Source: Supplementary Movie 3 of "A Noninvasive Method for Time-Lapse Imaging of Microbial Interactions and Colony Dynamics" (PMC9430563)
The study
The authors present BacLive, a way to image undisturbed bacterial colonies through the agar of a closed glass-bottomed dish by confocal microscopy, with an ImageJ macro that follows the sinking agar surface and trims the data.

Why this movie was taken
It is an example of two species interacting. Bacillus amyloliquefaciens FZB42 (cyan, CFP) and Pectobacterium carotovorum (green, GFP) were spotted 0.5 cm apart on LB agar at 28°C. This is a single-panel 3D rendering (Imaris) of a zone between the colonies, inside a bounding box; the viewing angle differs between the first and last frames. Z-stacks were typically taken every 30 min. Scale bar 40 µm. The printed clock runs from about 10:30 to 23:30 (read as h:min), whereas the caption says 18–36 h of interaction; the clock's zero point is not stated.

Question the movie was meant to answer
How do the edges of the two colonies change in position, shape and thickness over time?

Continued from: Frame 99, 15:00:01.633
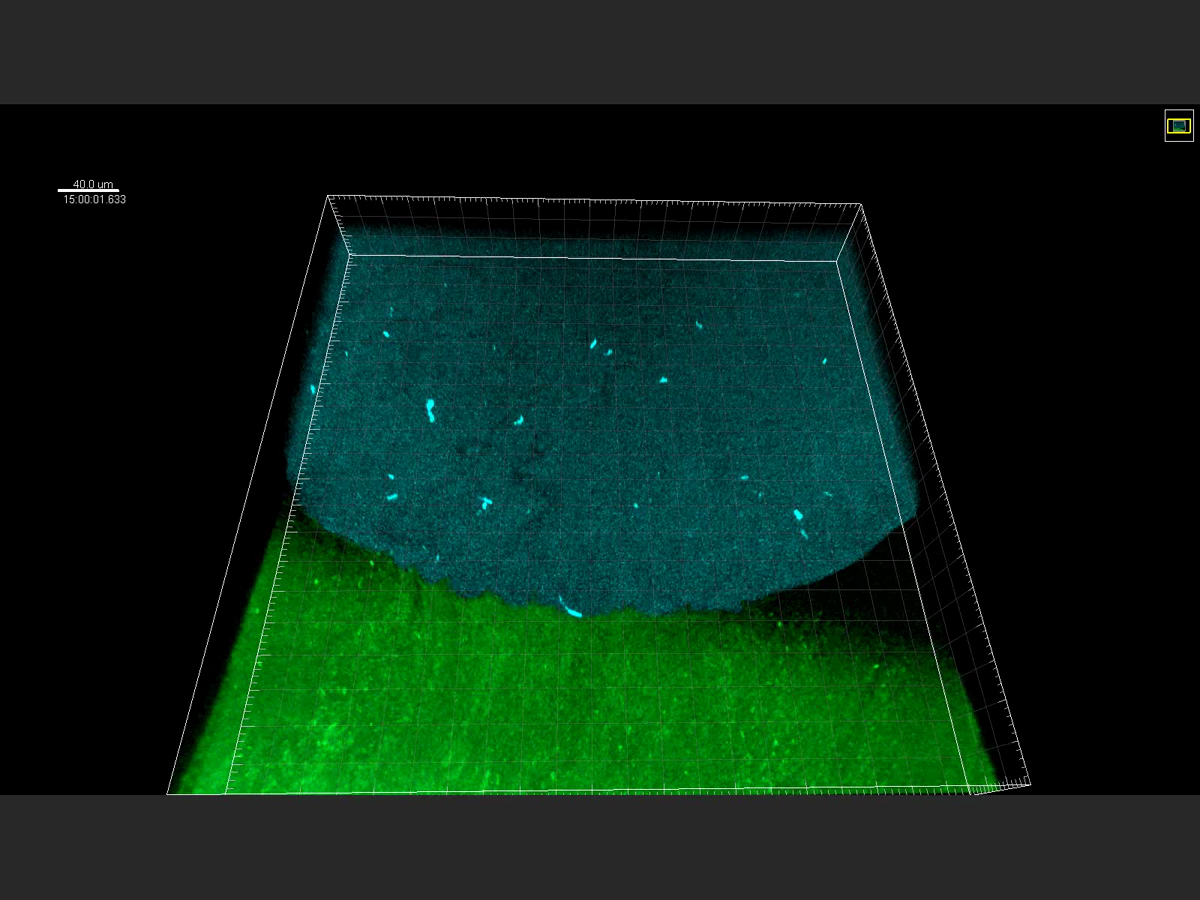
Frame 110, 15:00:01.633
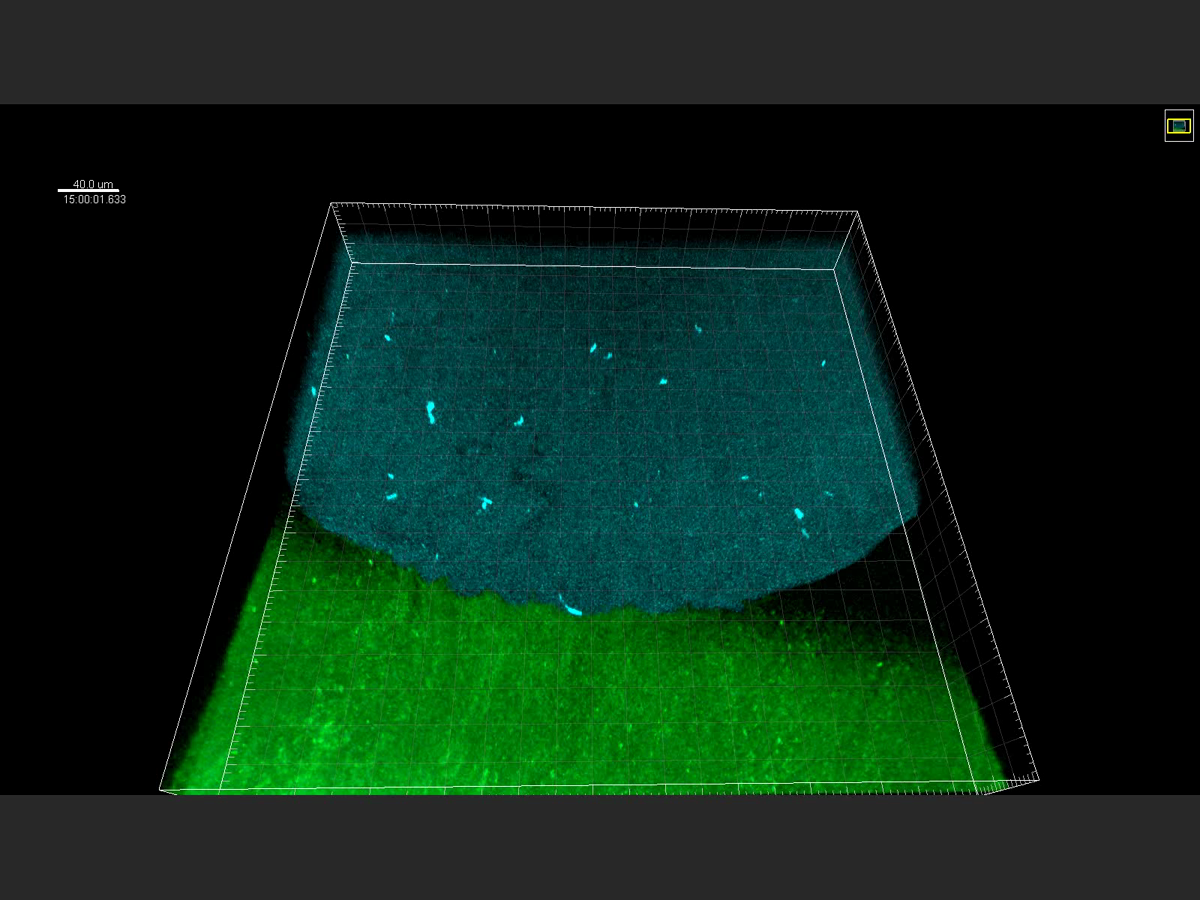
Neither colony grew or moved here: the clock holds at 15:00:01.633 and only the viewing angle tips slightly. The dark branching lines behind the Bacillus front keep their pattern as the view turns, so they probably belong to the colony rather than to one angle. The turn does not separate folds from thinner patches or cells with little CFP.

The CFP-bright cells lost near the open flank do not reappear, and the slender one near the contact remains faint. A changed viewing angle therefore explains their loss poorly, while departure from the rendered depth, CFP dilution and lysis all remain possible. The scallops, the tip rod or chain along the rim and the Pectobacterium grains also keep their arrangement, and the fate of the fringe cells beneath the contact stays unresolved.

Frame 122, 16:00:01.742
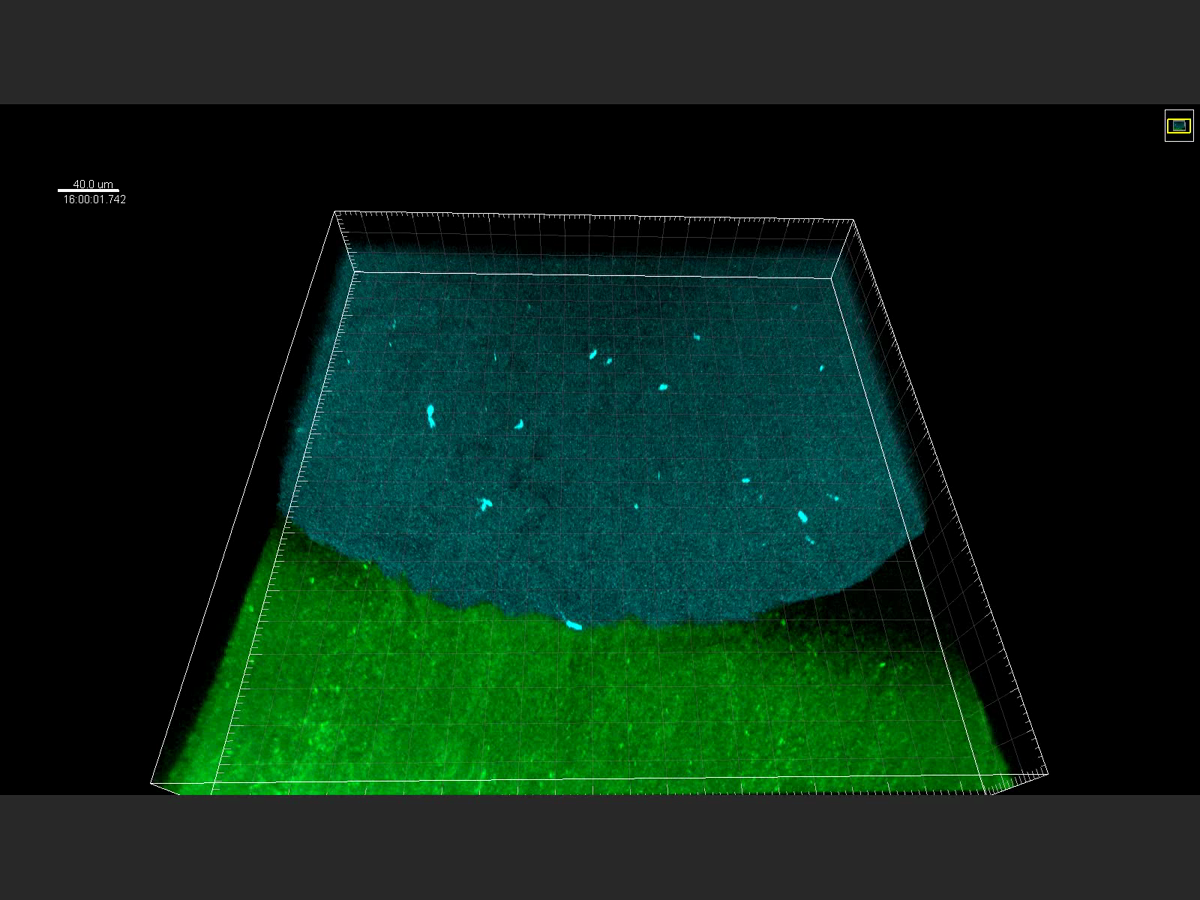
The Bacillus rim keeps growing at about the same pace, its tip gaining roughly 10 µm over the hour in two similar half-hour steps, so prolonged contact has not yet visibly slowed it. CFP-bright cells near the open flank are still carried outward while most deep ones hold their places. The closed-flank wedge shuts almost completely and the other narrows. Pectobacterium grains ahead of the rim keep their positions with no clearing, but one on the closed flank, still until the rim reached it, shifts about 3 µm forward in the second half hour. Bacillus is therefore probably starting to push the cells it touches, without moving the colony behind them.

Several CFP-bright cells dim or vanish in sequence: a deep one and one of a pair behind the contact by the first half hour, then the pair's other member and one at the far flank. The deep cell lies well away from Pectobacterium in a nearly still region, so contact killing or shear explains it poorly. Falling CFP, lysis or a small shift in depth would fit better. The inner arm of the tip rod also fades, leaving the bright part lying along the rim; detachment, tilt or CFP loss could do this.

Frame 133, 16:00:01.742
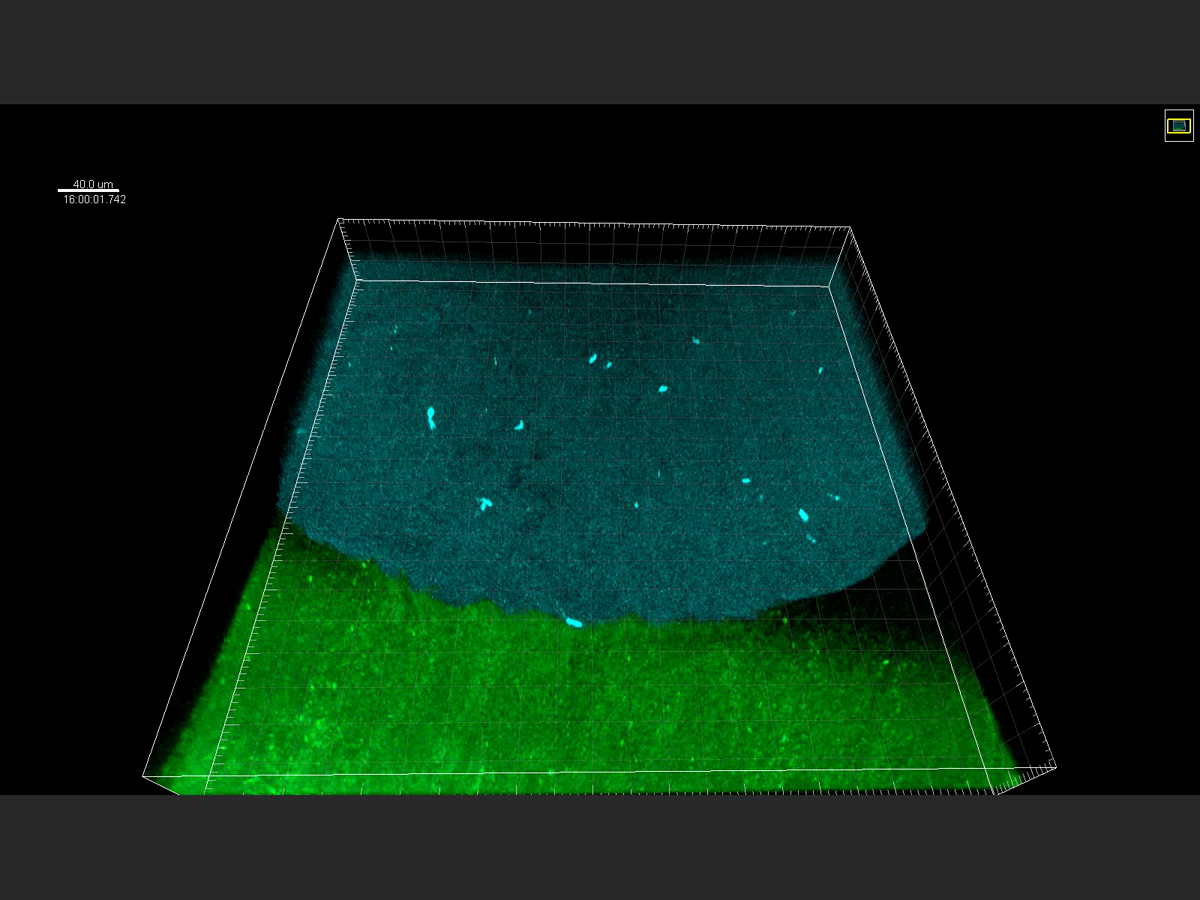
Neither colony grew or moved here: the clock holds at 16:00:01.742 and the view only tips to a slightly more oblique angle. The scalloped Bacillus rim keeps its outline against the same Pectobacterium grains, and the dark branching lines behind the front hold their pattern, so the hour's advance is not an effect of viewpoint.

The CFP-bright cells lost over the past hour, including the deep one, do not return as the view turns. Their disappearance is therefore unlikely to be just a matter of angle; falling CFP, lysis and departure from the rendered depth all still fit. The inner arm of the tip rod likewise stays faint while its bright part lies along the rim.

The rim and adjacent grains show no clear shift against each other, so this small turn still cannot tell whether Bacillus overrides, displaces or lyses the fringe.

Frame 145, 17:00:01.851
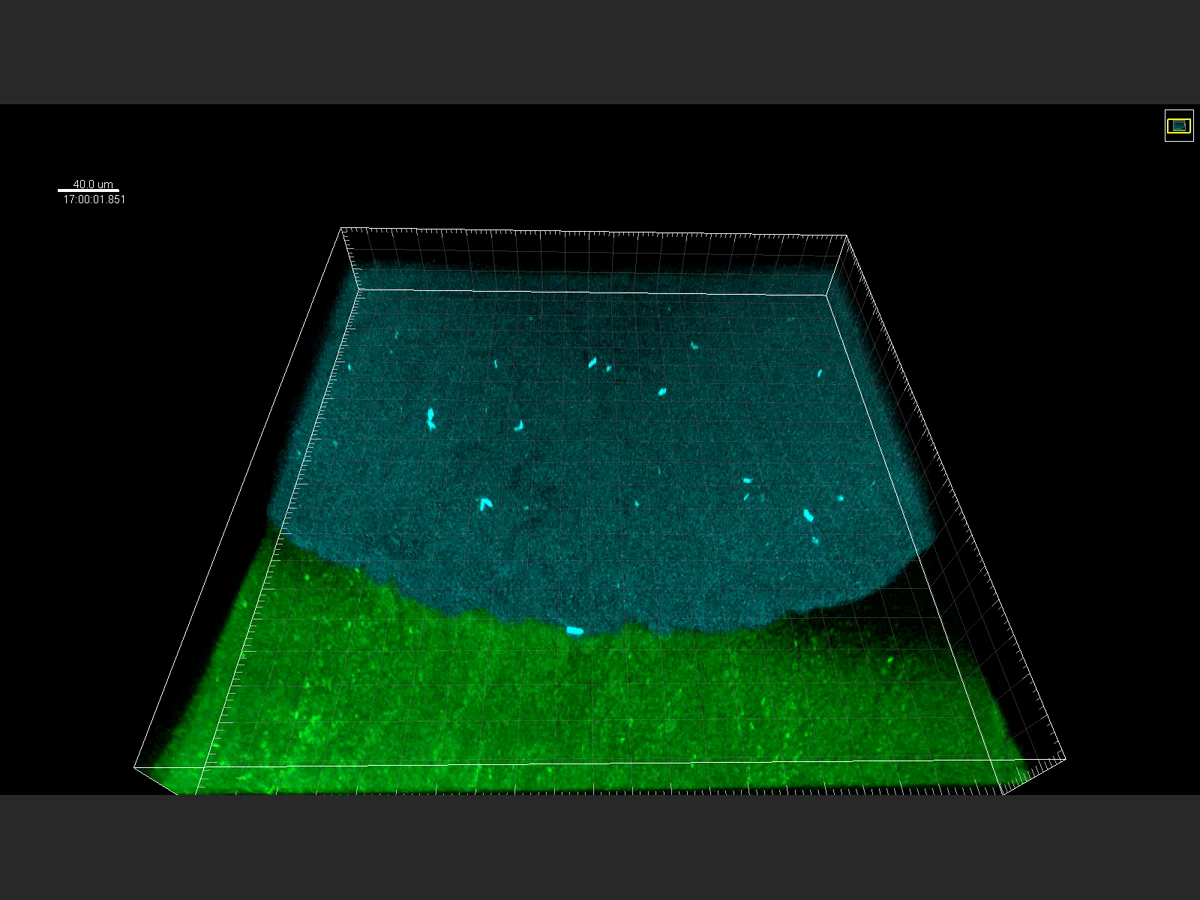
The Bacillus rim keeps advancing almost as before, its tip gaining roughly 9 µm over the hour in two similar half-hour steps, so the outer cells are probably still fed and dividing. CFP-bright cells near the open flank edge outward while most deeper ones stay put. Pectobacterium grains beyond the contact hold their places, with no clearing ahead, as the remaining agar wedge narrows. The closed-flank grain already touched by Bacillus, however, is carried a further 5 µm or so with the rim, which is direct evidence that contact displaces Pectobacterium locally.

The tip rod looks shorter and thicker and lies along the rim in this tilted view. A single-plane companion movie of the same colonies still shows its section oblique to the rim, so part of the change is probably tipping in depth; compression between advancing neighbours and resistance ahead could drive it. A small notch beside it moves forward with the edge, so it is more likely a lagging sector of the rim than a fixed obstruction on the agar.

Several small CFP-bright spots appear in Bacillus, including one beside a flank cell by the first half hour and others behind the contact. Gains as well as losses favour shifts in depth or changing CFP levels; lysis alone cannot explain this turnover.

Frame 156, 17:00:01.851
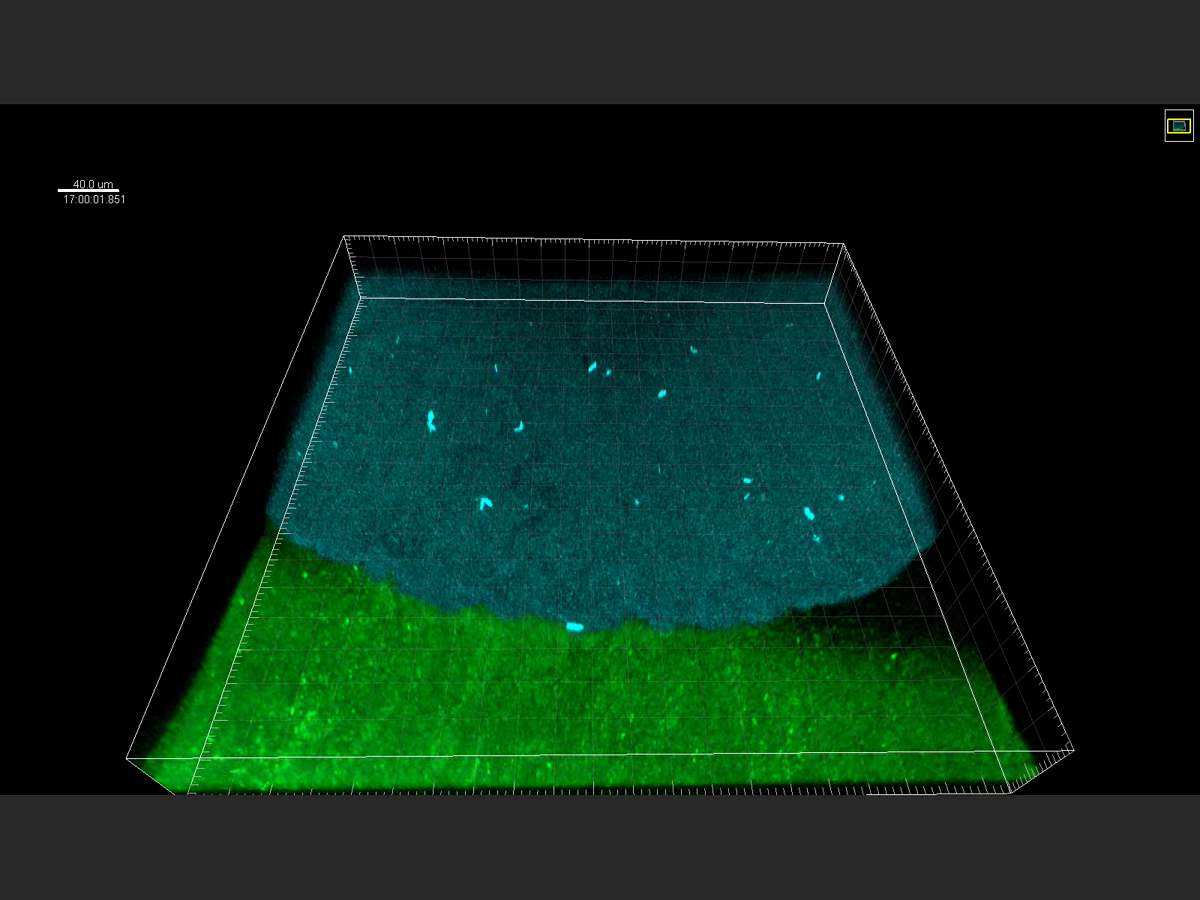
Neither colony grew or moved here: the clock holds at 17:00:01.851 and the view only tips to a slightly more oblique angle. The small CFP-bright spots gained over the past hour, beside the flank cell and behind the contact, stay in place as the view turns. They therefore probably mark real cells or short chains within Bacillus, although the turn cannot show whether these rose into the rendered depth or increased their CFP.

The tip rod still appears parallel to the rim, and the notch beside it and the scallops keep their form, so the rod did change over the past hour. This small turn cannot tell rotation along the surface from tipping in depth. Pectobacterium still reaches the Bacillus edge along the closed flank, with its dim fringe and brighter grains unchanged, while the agar wedge persists on the other flank. The angle still leaves unresolved what happens to fringe cells at the contact.

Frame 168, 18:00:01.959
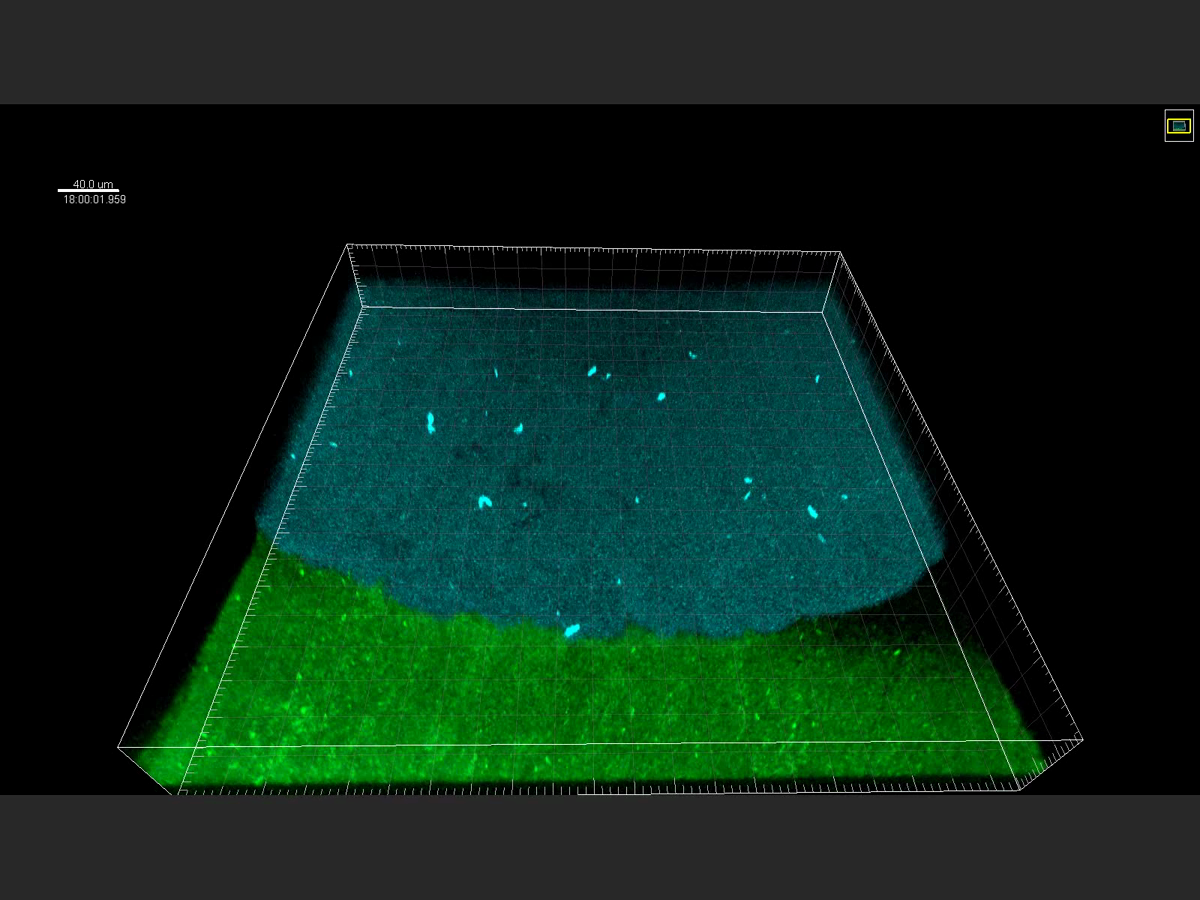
The Bacillus rim keeps expanding across the Pectobacterium margin, but slightly more slowly: its tip gains about 9 µm this hour, against about 11 µm per hour at first. It draws closer to untouched Pectobacterium grains along the closed flank that hold their places, while the grain it already touches is carried forward about 10 µm with the rim. The agar wedge on the other flank narrows without clearing ahead.

Pectobacterium has also changed deeper in its colony. On the closed-flank side, roughly 150 µm behind its fringe, its surface has sunk from at least 60 µm at the start to about 42 µm, and its GFP has dimmed by about a quarter. Bacillus stays near 27-30 µm thick with steady CFP, so the viewing angle does not explain this. Spreading, drying, cell loss or, for the dimming, bleaching are all possible.

The tip rod stays short and parallel to the rim through the first half hour, then looks oblique and taller as the edge moves slightly beyond it, so it is probably tipping up out of the plane. A small CFP-bright spot appears behind the tip and another brightens near the closed flank in the first half hour; both persist. One beside the rod appears by the end, while a slender cell near the open flank fades.

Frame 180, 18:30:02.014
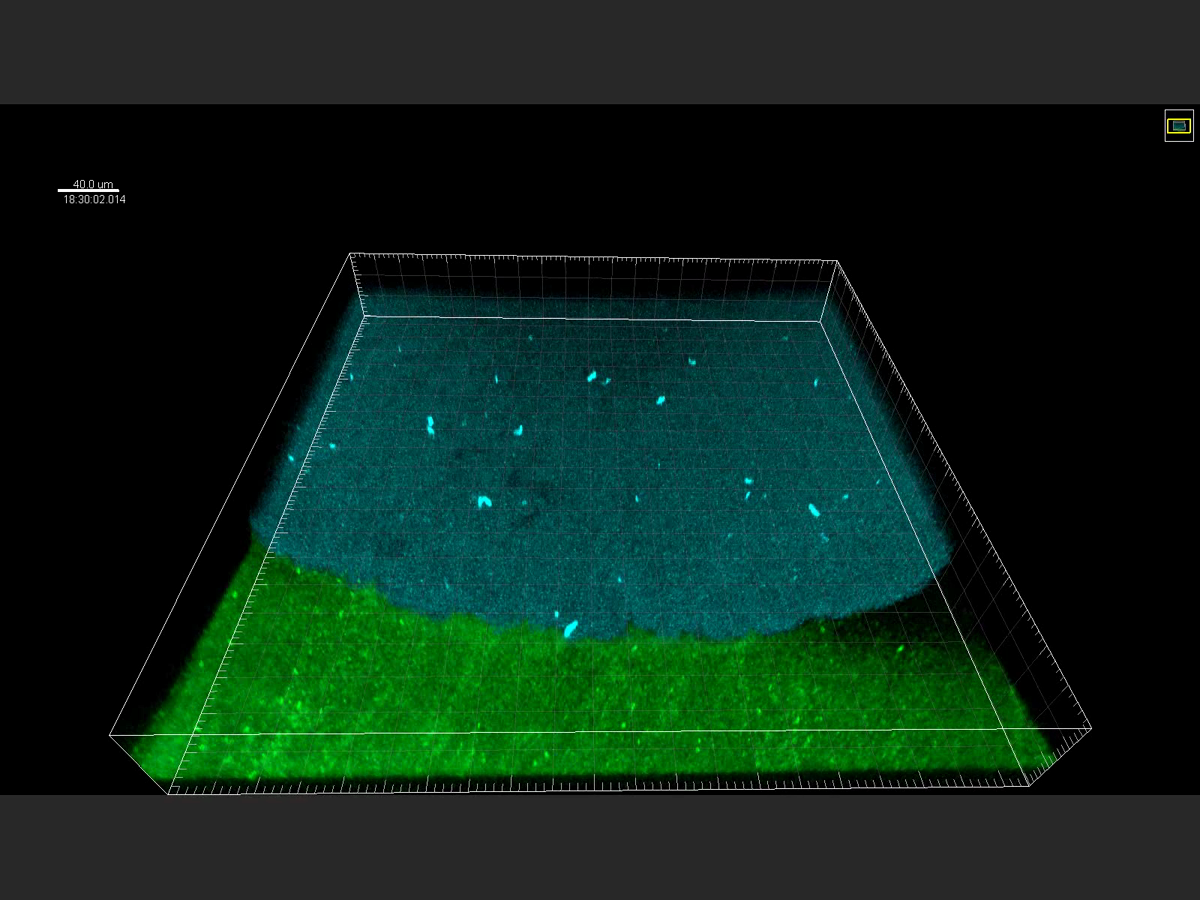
The Bacillus rim continues its slow expansion, gaining about 4 µm at the tip after allowing for the view, a little less than in earlier half hours. Both flanks edge outward and the open agar wedge shrinks slightly. Growth is thus slowing gently but not stopping; nutrient depletion, crowding or Pectobacterium could each contribute. Most Pectobacterium grains beside the scalloped contact stay in place, apart from those Bacillus already touches, which creep forward, and again no clearing precedes the rim.

The CFP-bright tip rod now points steeply across the rim. It changes with the new time point and keeps its form while only the view tips, so the change is real. In a single-plane companion movie its section shrinks to a stub instead of swinging across the rim, so it has most likely tipped upright within the colony. In other bacterial colonies, rods squeezed by growing neighbours buckle and stand up in this way (PMC12106844).

Several small, dim CFP spots appear across Bacillus, both deep in the lobe and near the open flank, while the slender cell there fades further. Their spread far from the contact favours reporter variation or movement in depth over a local response to Pectobacterium.

